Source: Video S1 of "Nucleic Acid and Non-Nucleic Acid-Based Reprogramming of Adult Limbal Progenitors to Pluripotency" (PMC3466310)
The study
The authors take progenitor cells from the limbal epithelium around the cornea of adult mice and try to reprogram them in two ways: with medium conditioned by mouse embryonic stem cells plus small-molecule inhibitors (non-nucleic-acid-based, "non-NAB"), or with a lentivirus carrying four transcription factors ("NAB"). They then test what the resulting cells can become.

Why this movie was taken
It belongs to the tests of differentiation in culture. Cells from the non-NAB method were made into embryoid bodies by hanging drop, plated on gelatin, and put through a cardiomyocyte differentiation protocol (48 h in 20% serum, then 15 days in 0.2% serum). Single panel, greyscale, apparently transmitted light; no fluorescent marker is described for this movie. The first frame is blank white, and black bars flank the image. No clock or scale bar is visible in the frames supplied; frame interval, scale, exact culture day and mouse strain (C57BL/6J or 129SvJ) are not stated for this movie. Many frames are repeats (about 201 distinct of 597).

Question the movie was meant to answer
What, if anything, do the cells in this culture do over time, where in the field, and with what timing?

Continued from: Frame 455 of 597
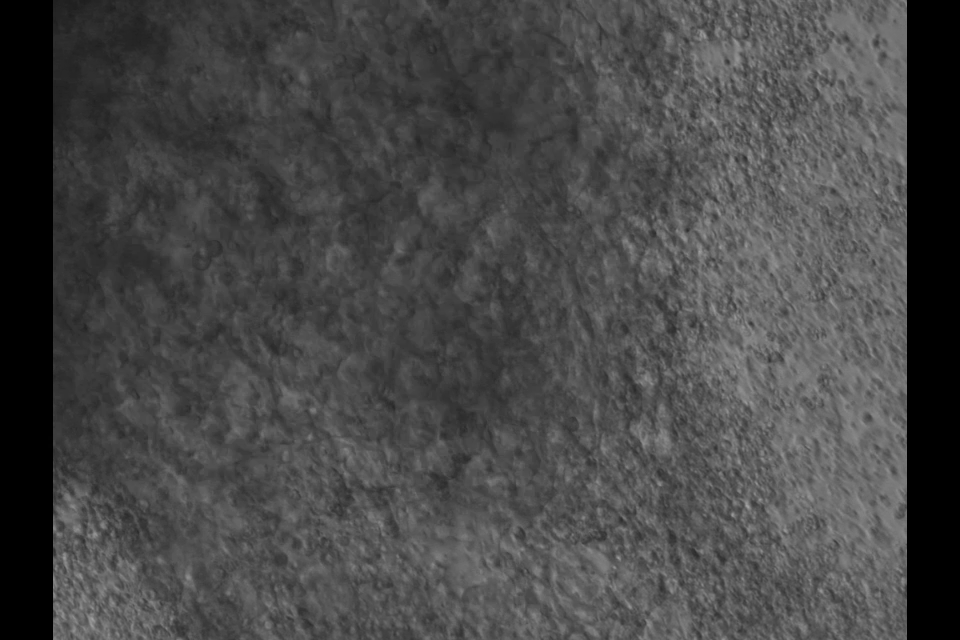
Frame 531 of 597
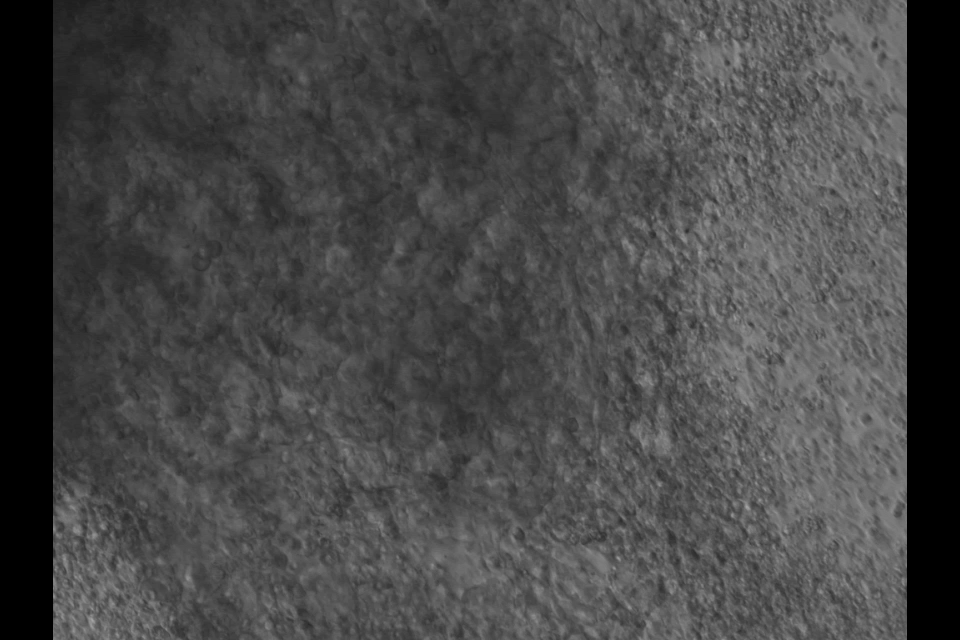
The thick core beats weakly through this interval and is at rest in the current frame. Three pulls appear, near frames 458, 485 and 521, each reversing by the next image. The middle one is moderate; the other two are faint. All three draw the deep core and lower rim toward the middle, as earlier pulls did, and the side facing the outgrowth contributes only to the middle one. Between and after them the tissue keeps its resting shape, and the cells in the thin outgrowth hold position and focus.

Activity has therefore weakened since the strong pair just before, without stopping. Fewer cells may be recruited, each may shorten less, or the images may by chance catch only the start or end of stronger beats; displacement alone cannot tell these apart. In cardiomyocytes, a smaller calcium release or failed spread between poorly coupled cells would give weak local beats, but neither is reported here. The faint pulls are seen mostly in the deep core and lower rim, which suggests that these can shorten without engaging the flank. The unmoved outgrowth suggests that active shortening stays within the core, or that too little force reaches those cells to displace them.

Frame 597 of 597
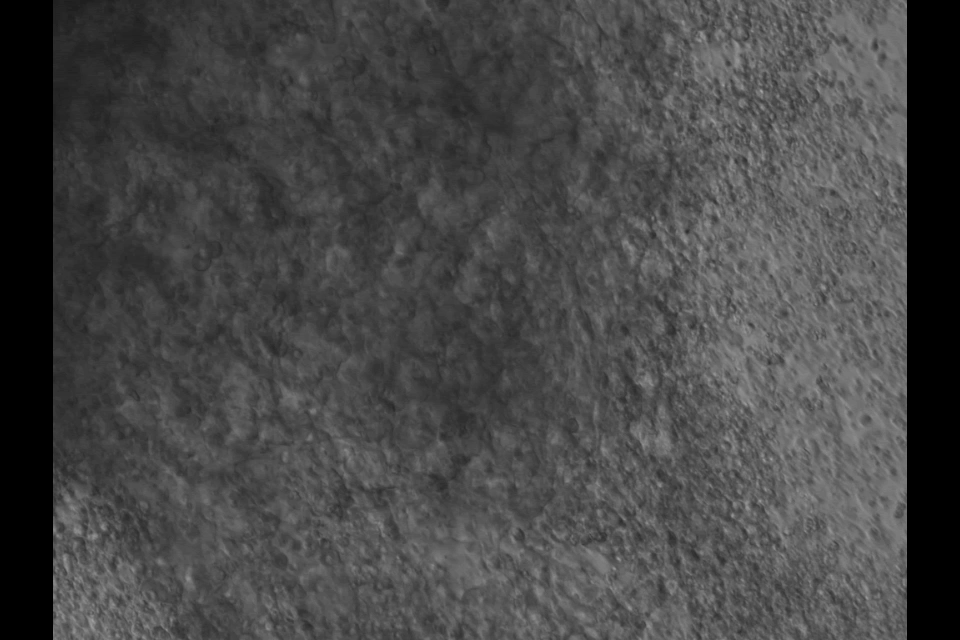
The thick core is still beating at the end of the movie: it contracts several times here, strongly near frame 590, and is back at rest in the final image. The sites vary. Near frame 539 the flank side and middle shorten while the deep core and rounded pair hardly move. Near frame 545 the deep core and lower rim pull, and in the next image a trace of movement remains on the flank. Near frame 557 tissue from above and below converges on one small patch of the inner core, a pattern not seen clearly before. A faint deep pull near frame 581 precedes the strong one, which carries the streak and pair inward. The thin outgrowth stays put.

The weaker beats of the previous interval were therefore not a lasting decline. Several local patterns within one core suggest several contractile patches that sometimes fire together and sometimes alone, though late phases of one spreading wave could explain some. Brief activation and elastic return are consistent with immature cardiomyocytes. Calcium or voltage recordings, with sarcomere and cardiac markers, would be needed to establish the cells' identity and coupling.

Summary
Limbal-derived cells, plated as an embryoid body, formed a thick multilayered core with a thin outgrowth around it. The core contracted and relaxed throughout the movie while the outgrowth showed no twitching. About 33 pulls can be counted, some 21 of them large; the large ones include those near frames 41, 50, 65, 77, 98, 113, 164, 185, 197, 230, 239, 272, 290, 341, 353, 380, 392, 410, 443, 452 and 590. Activity weakened between about 455 and 585, then recovered.

In strong pulls, the lower rim, deep core and upper flank converge on the core's middle by up to about a third of a rounded cell's width, compressing the core and stretching tissue just outside its lower rim. Most pulls last one image and reverse fully by the next. This fits contractile cells shortening briefly while stretched matrix and passive neighbours restore the resting shape. In mouse embryonic stem cell-derived ventricular-like cardiomyocytes, spontaneous beating depends on L-type calcium channels and sodium-calcium exchange [PMC6042741]; neither is reported here. A slow drift carries core and outgrowth together and does not explain the pulls.

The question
Largely answered. Cells in the thick core contract and relax repeatedly; the thin outgrowth does not visibly contract. Larger pulls are 2 to 18 images apart, averaging about 7, with no regular rhythm detected. New images arrive every third frame, so spacing can be counted in images, but the real interval is unknown and brief beats could fall between images; no true rate follows. The site also varies: most pulls involve the deep core and lower rim, often with the flank side, but those near 29, 164 and 539 are largely confined to the flank side and middle. The paper's movie of virally reprogrammed cells shows similarly brief, unevenly spaced pulls in a thick mass. The behaviour is consistent with immature cardiomyocytes, but the movie proves neither cardiac identity nor electrical coupling, and cannot by itself show that the cells came from reprogrammed limbal progenitors.

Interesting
1. The core seems to contain at least two partly independent contractile regions, deep and flank-side, and perhaps a third small patch active near 557. They may be separate pacemaking groups joined by weak coupling (moderate confidence that patterns differ, low for the cause). Calcium imaging across the core, with and without a gap-junction blocker, would test it: blocking should make joint pulls split into separate ones.

2. In several episodes (95–98, 149–152, 269–272, more faintly 545–548), the deep core moves before the flank side. A wave starting in the deep core could explain this, but so could elastic lag (low to moderate confidence). Fast voltage imaging would separate a travelling activation from delayed passive movement, and ablating the deep site should silence or shift the start.

3. Spacing and strength are uneven, with strong close pairs, such as 443 and 452, and a weak spell afterwards. Immature pacemaking, intermittent conduction or undersampling could each contribute (low confidence). Longer, faster timestamped recordings with multielectrode arrays would show whether the rhythm is truly irregular; staining for cardiac troponin T, alpha-actinin and connexin 43, with skeletal and smooth muscle markers, would test identity and why the outgrowth stays still.

